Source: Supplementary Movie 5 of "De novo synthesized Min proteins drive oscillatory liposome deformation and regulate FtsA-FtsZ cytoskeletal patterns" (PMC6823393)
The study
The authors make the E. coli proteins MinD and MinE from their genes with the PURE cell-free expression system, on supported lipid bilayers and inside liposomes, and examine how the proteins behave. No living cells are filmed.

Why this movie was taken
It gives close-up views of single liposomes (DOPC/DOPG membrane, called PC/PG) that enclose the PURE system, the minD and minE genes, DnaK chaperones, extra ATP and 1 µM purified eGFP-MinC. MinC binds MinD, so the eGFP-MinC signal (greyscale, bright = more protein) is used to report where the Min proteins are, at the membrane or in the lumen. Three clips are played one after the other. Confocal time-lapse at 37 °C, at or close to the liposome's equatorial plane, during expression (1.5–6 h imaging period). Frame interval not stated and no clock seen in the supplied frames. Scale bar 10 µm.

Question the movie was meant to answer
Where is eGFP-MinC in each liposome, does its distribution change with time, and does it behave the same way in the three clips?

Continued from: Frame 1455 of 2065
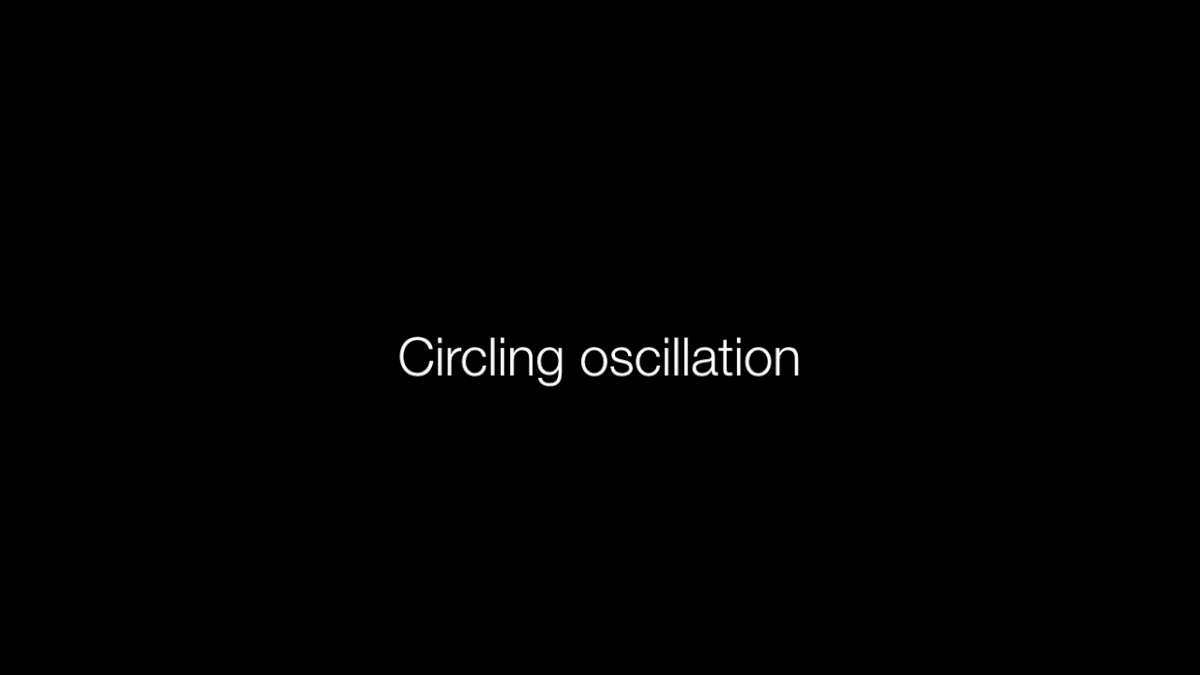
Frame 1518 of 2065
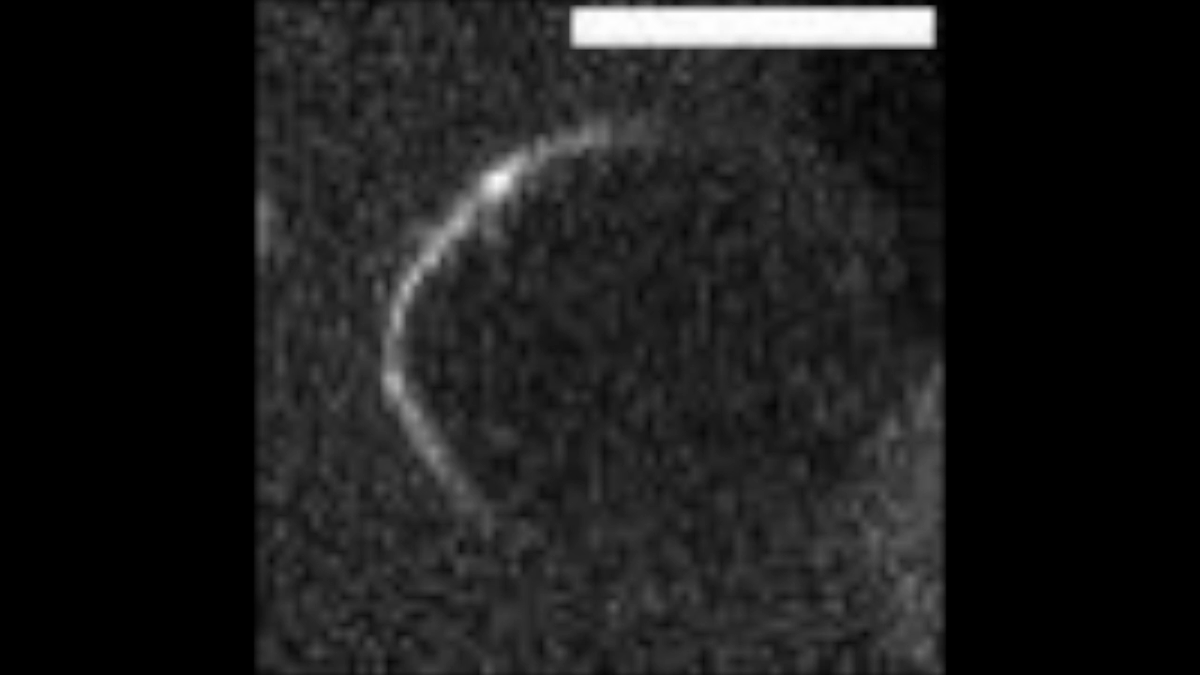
In this new, rounder liposome, the Min proteins keep one side of the membrane coated while the opposite side stays bare, and the coated zone moves first one way and then the other. eGFP-MinC first covers the top and one flank, with an intense ring at a bud-like bulge between them. One sampled step later the bulge and its flank are nearly bare and a thin arc remains over the top. In the next steps overlapping arcs run anticlockwise down the opposite flank to the lower left. The arc strengthens there, pauses, then turns and advances clockwise toward the top as its lower end recedes. MinD-ATP is probably binding at the leading end while MinE releases it at the trailing end.

The lumen stays darker than the surroundings throughout, so there is no bulk-release phase. The overlapping arcs fit a travelling wave better than end-to-end switching, but its direction is not yet settled and a full circuit has not been seen.

The bulge disappears along with its coat, leaving a few small bright bodies beside the vesicle, so bound Min may sustain it. A small attached vesicle leaving focus is also possible.

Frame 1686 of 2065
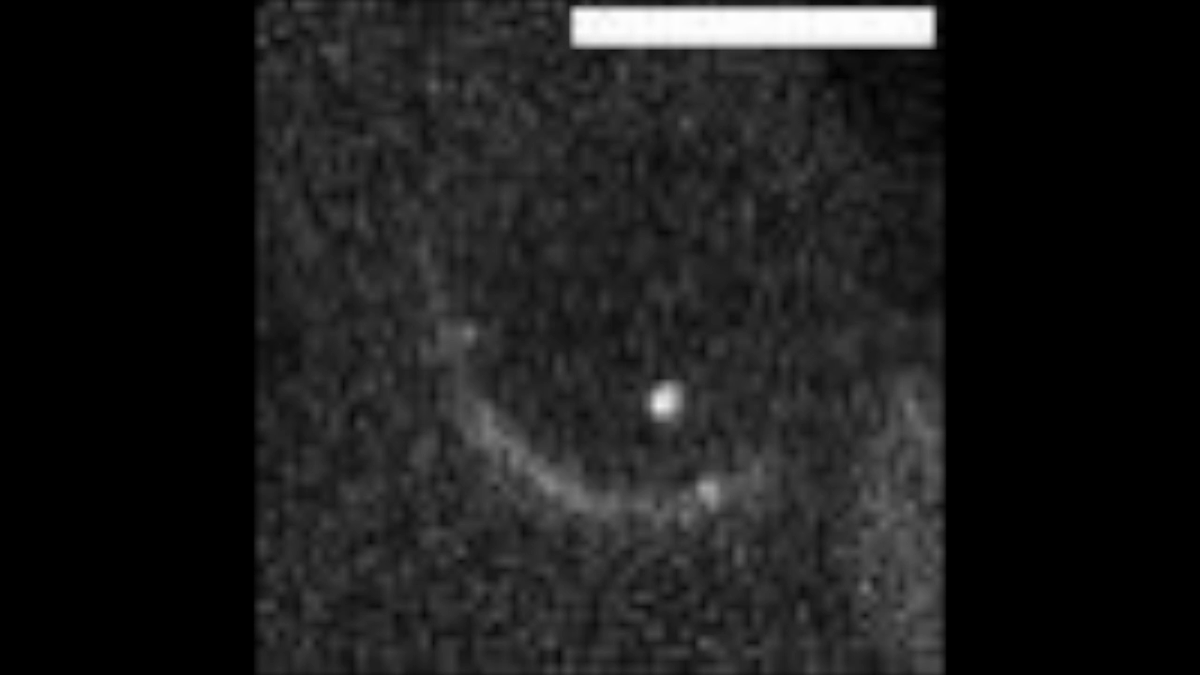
The Min proteins now travel round the membrane in one direction for nearly two circuits, which makes end-to-end switching unlikely in this liposome. The eGFP-MinC arc goes clockwise from the left flank over the top, down the right flank, along the bottom and back, then repeats. Successive arcs mostly overlap, and the lumen never visibly fills. MinD is therefore probably rebinding just ahead of the zone where MinE releases it. Matching sites are coated again about 84–92 movie frames later.

A coated ring forms at the upper right on each pass and is absent when the wave is elsewhere; the second time it blurs into a patch as the coat moves on. That second ring lies inside the outline, so the "bulge" may be an inward fold, or an attached inner vesicle moving through focus.

Bright bodies come and go in the lumen without a fixed relation to the arc. They could be aggregates, or small inner vesicles that bind Min, drifting through the section. The present arc, at the bottom and lower left, is dimmer.

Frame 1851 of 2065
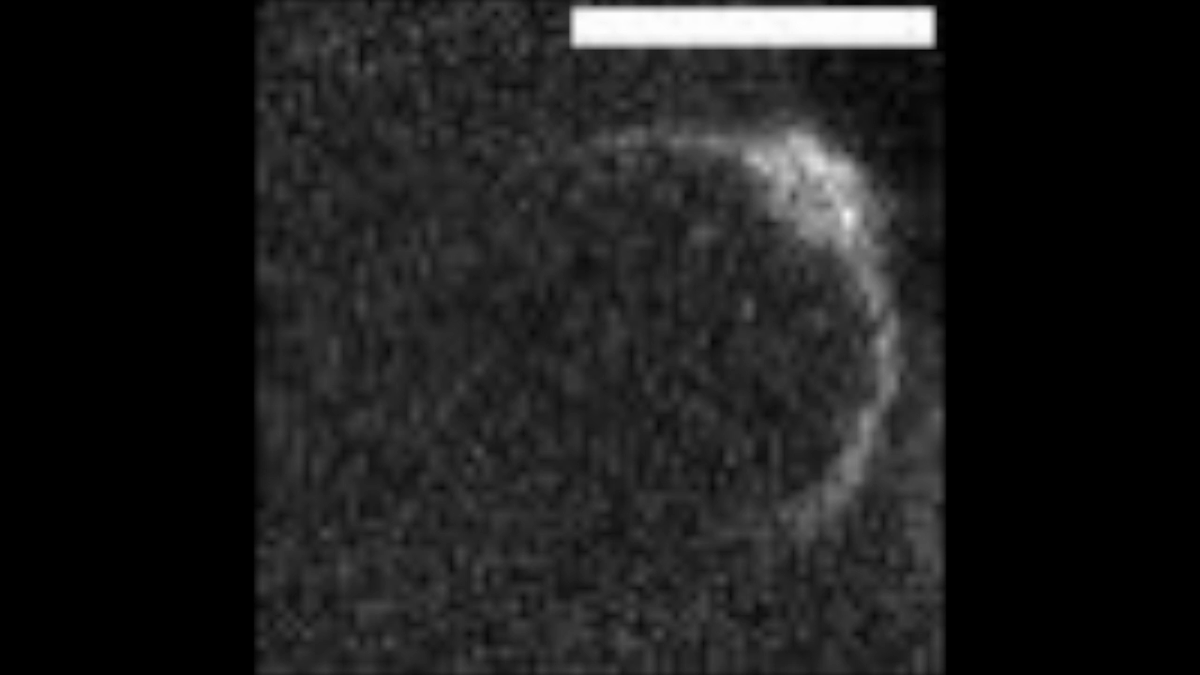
The Min wave continues clockwise for about one and a half more turns, so circling persists in this liposome. eGFP-MinC passes from the bottom and lower left to the top and right flank, down to the bottom, back to the lower left, over the top, and now down the right side. Bottom and right-hand positions recur after about 104–116 movie frames, longer than in the previous turn, so the pace is variable. Early on, the rim nearly vanishes without the lumen brightening. The coat may then lie mostly above or below the section, or released protein may be too dilute to see.

The upper-right pocket fills as the wave arrives, sharpens into an intense ring, then loses its coat. The left flank later becomes angular, so the membrane is deformable; bound Min may help reshape it.

A small coated ring appears at the bottom where the wave passes. Some of the bodies in the lumen may therefore be inner vesicles or membrane folds that bind Min.

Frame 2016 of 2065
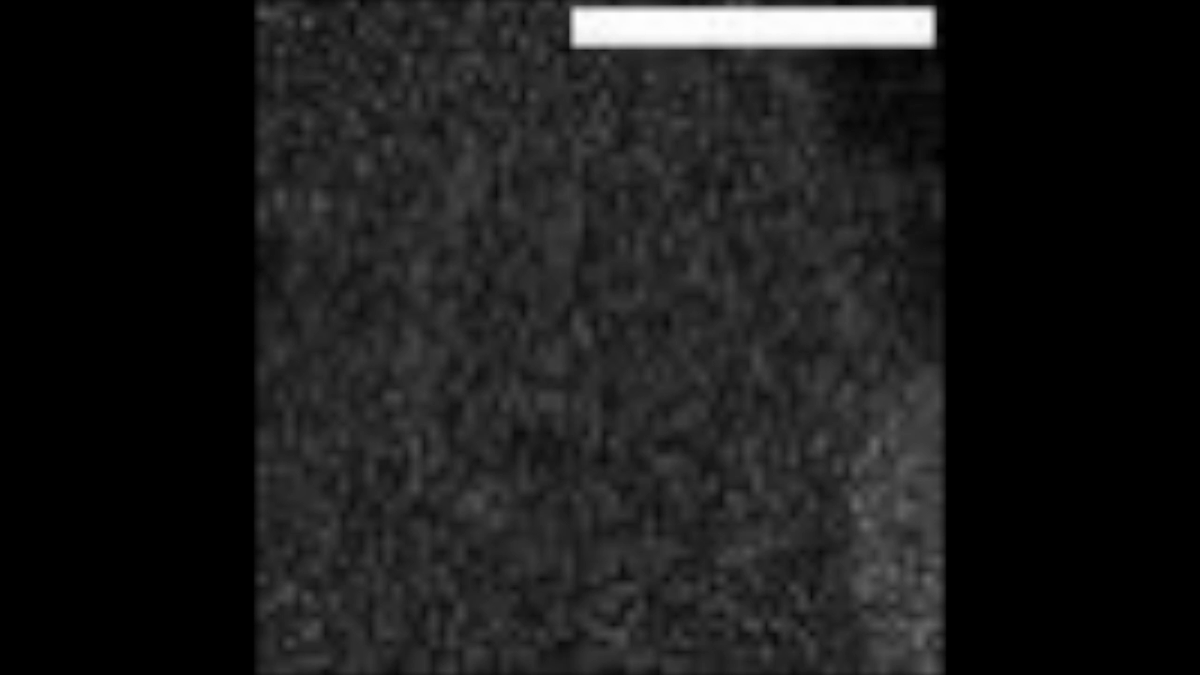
The Min wave makes nearly two more clockwise circuits, then leaves the imaged membrane almost bare. eGFP-MinC moves from the right flank to the bottom and then to the left and top, and repeats that order. The positions recur after about 72–92 movie frames, shorter than in the previous turn, so the wave really changes pace.

The right flank should be coated again now, but no rim is visible. The lumen, which had become slightly brighter than its surroundings while the left side was coated, falls back to about their level as the rim disappears. Neighbouring haze persists, arguing against lost illumination or focus across the field. Release into the lumen should have raised its signal, so the coat more probably lies above or below the section, though strong dilution is possible. The earlier near-disappearance was followed by recovery, so this need not mean arrest.

The upper-right pocket does not refill on the second pass, while bodies along the bottom brighten strongly with the wave and then vanish. The Min-binding folds or inner vesicles are therefore probably mobile or transient, rather than fixed at one site.

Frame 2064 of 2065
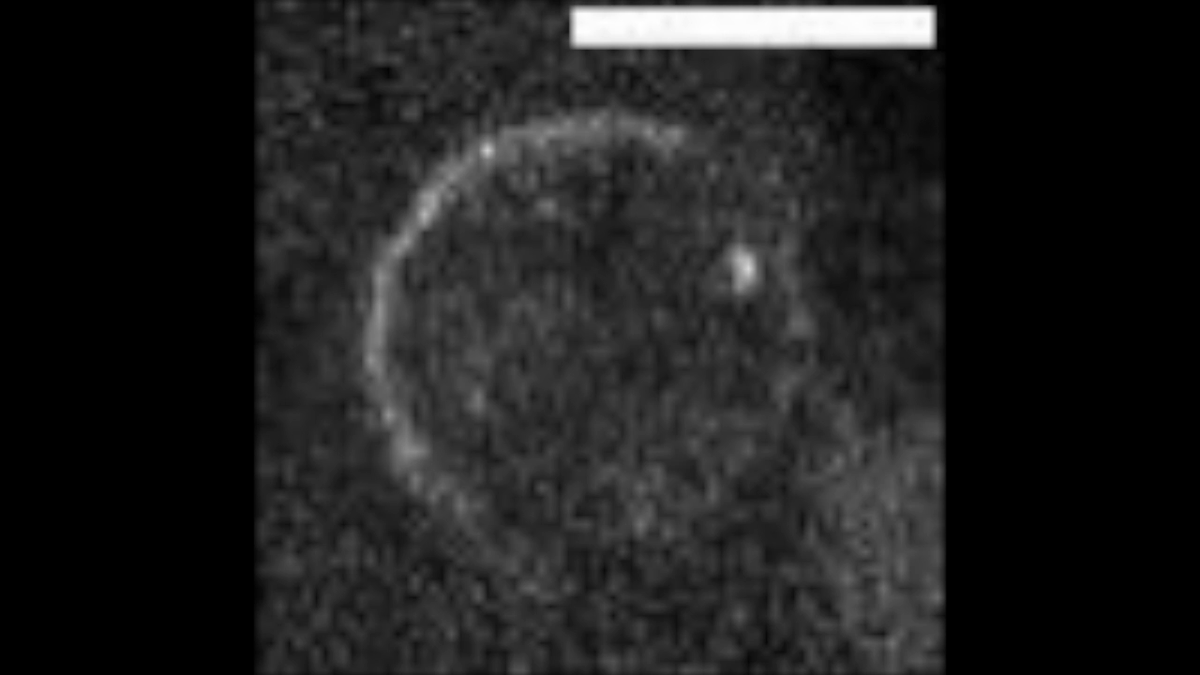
The Min cycle restarts on the bare membrane, so the previous near-disappearance was a phase of the oscillation, not arrest. eGFP-MinC first returns as a weak arc at the bottom and lower right, which strengthens and spreads up both flanks until the whole rim is coated. It then clears from the lower right within one sampled step, leaving an arc over the left flank and top with faint traces on the right. This order still fits a clockwise wave, with MinE probably releasing MinD behind it.

The shift from bare to fully coated is not simple in-plane circling. The wave may be tilted, so its coat lies above or below the section and then crosses it, or a whole-membrane pulse may be mixed in. The lumen was not clearly brighter in the bare phase, which favours the tilted wave, though diluted protein could be missed.

A bright body near the bare right flank does not match the local coat, so not every inclusion follows the wave. Unlike the end-to-end liposome, this one mainly circulates Min proteins.

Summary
MinD-ATP binds PC/PG membrane and carries eGFP-MinC with it. From other work, MinE then triggers hydrolysis and releases MinD, which diffuses, exchanges nucleotide and rebinds (PMC7986748). Only eGFP-MinC is visible here, so MinE's part is inferred. The frames carry no clock, so times are movie frames.

The movie opens, before the annotated frames, with a round liposome about 10 µm across (25–725). Its whole rim lights up while the lumen darkens, and then the reverse: 15 pulses, about 46 frames apart. The pulses weaken with time.

In the second liposome (753–1453), eGFP-MinC pulsed between lumen and membrane at first, with one passage onto a lower lobe (829–857) and rims again at 881, 925 and 973. From about 1000 it switched between an upper cap and the lower lobe, whose outline recurred after 104–112 frames. The lobe's interior stayed near the outside level while the upper lumen swung from about half to one and a half times that level. It is probably a vesicle or fold coated from the upper lumen, not a lobe sharing it.

In the third, about 12 µm across, a coated arc first shifted anticlockwise, then circled clockwise (from about 1509) for some five turns, each taking roughly 70–115 frames. The rim nearly vanished around 2016, was fully coated by 2053, then became an arc again by 2064.

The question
Yes, the distribution changes with time, and it differs between clips. In the first liposome eGFP-MinC alternates between the whole membrane and the lumen. In the second it moves from lumen (774) to rim (790, 987), then between an upper cap and the lower lobe (1155–1452; the lobe is coated at 1356). In the third it stays mainly on the membrane as a circling arc (1518–2064; lower left at 1686, left and top at 2064). That lumen starts darker than its surroundings and rises to about their level or slightly above, without filling in bulk. "Pulsing", "pole-to-pole" and "circling" are the authors' labels, and the order of events supports them within one optical section.

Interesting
1. Membrane shape changes with the Min cycle. The second liposome's cap repeatedly closes into a ring, and the third's upper-right pocket appears with the wave on most passes. Bound Min may bend membrane. Moderately sure that shape and coat covary, unsure of cause; tilt or adhesion could contribute. Test with a membrane dye, z-stacks and a MinE-free control.

2. Liposomes change mode. The second goes from pulsing to end-to-end switching, and another movie of this study shows the third pulsing before it circles. In other artificial cells, pulsing gave way to standing and then travelling waves, and more MinE favoured standing waves (PMC9177070). Continuing expression may alter the MinE:MinD ratio here, or shape may select the mode. Confident of the change, low confidence in the cause. Test with labelled MinE and purified proteins at fixed ratios.

3. Inner membranes probably join the cycle. In the pulsing liposome, lumenal bodies are brightest when the rim is coated and mostly disappear when MinC fills the lumen. In the circling one, some brighten with the wave, while others, such as the body near the right flank at 2064, do not match it. The second liposome's lower lobe may be a large example; in the study's MinD-only movie, a depleted liposome holds similar bubbles at about the outside level. Moderate confidence; test with membrane dye and a lumenal dye.

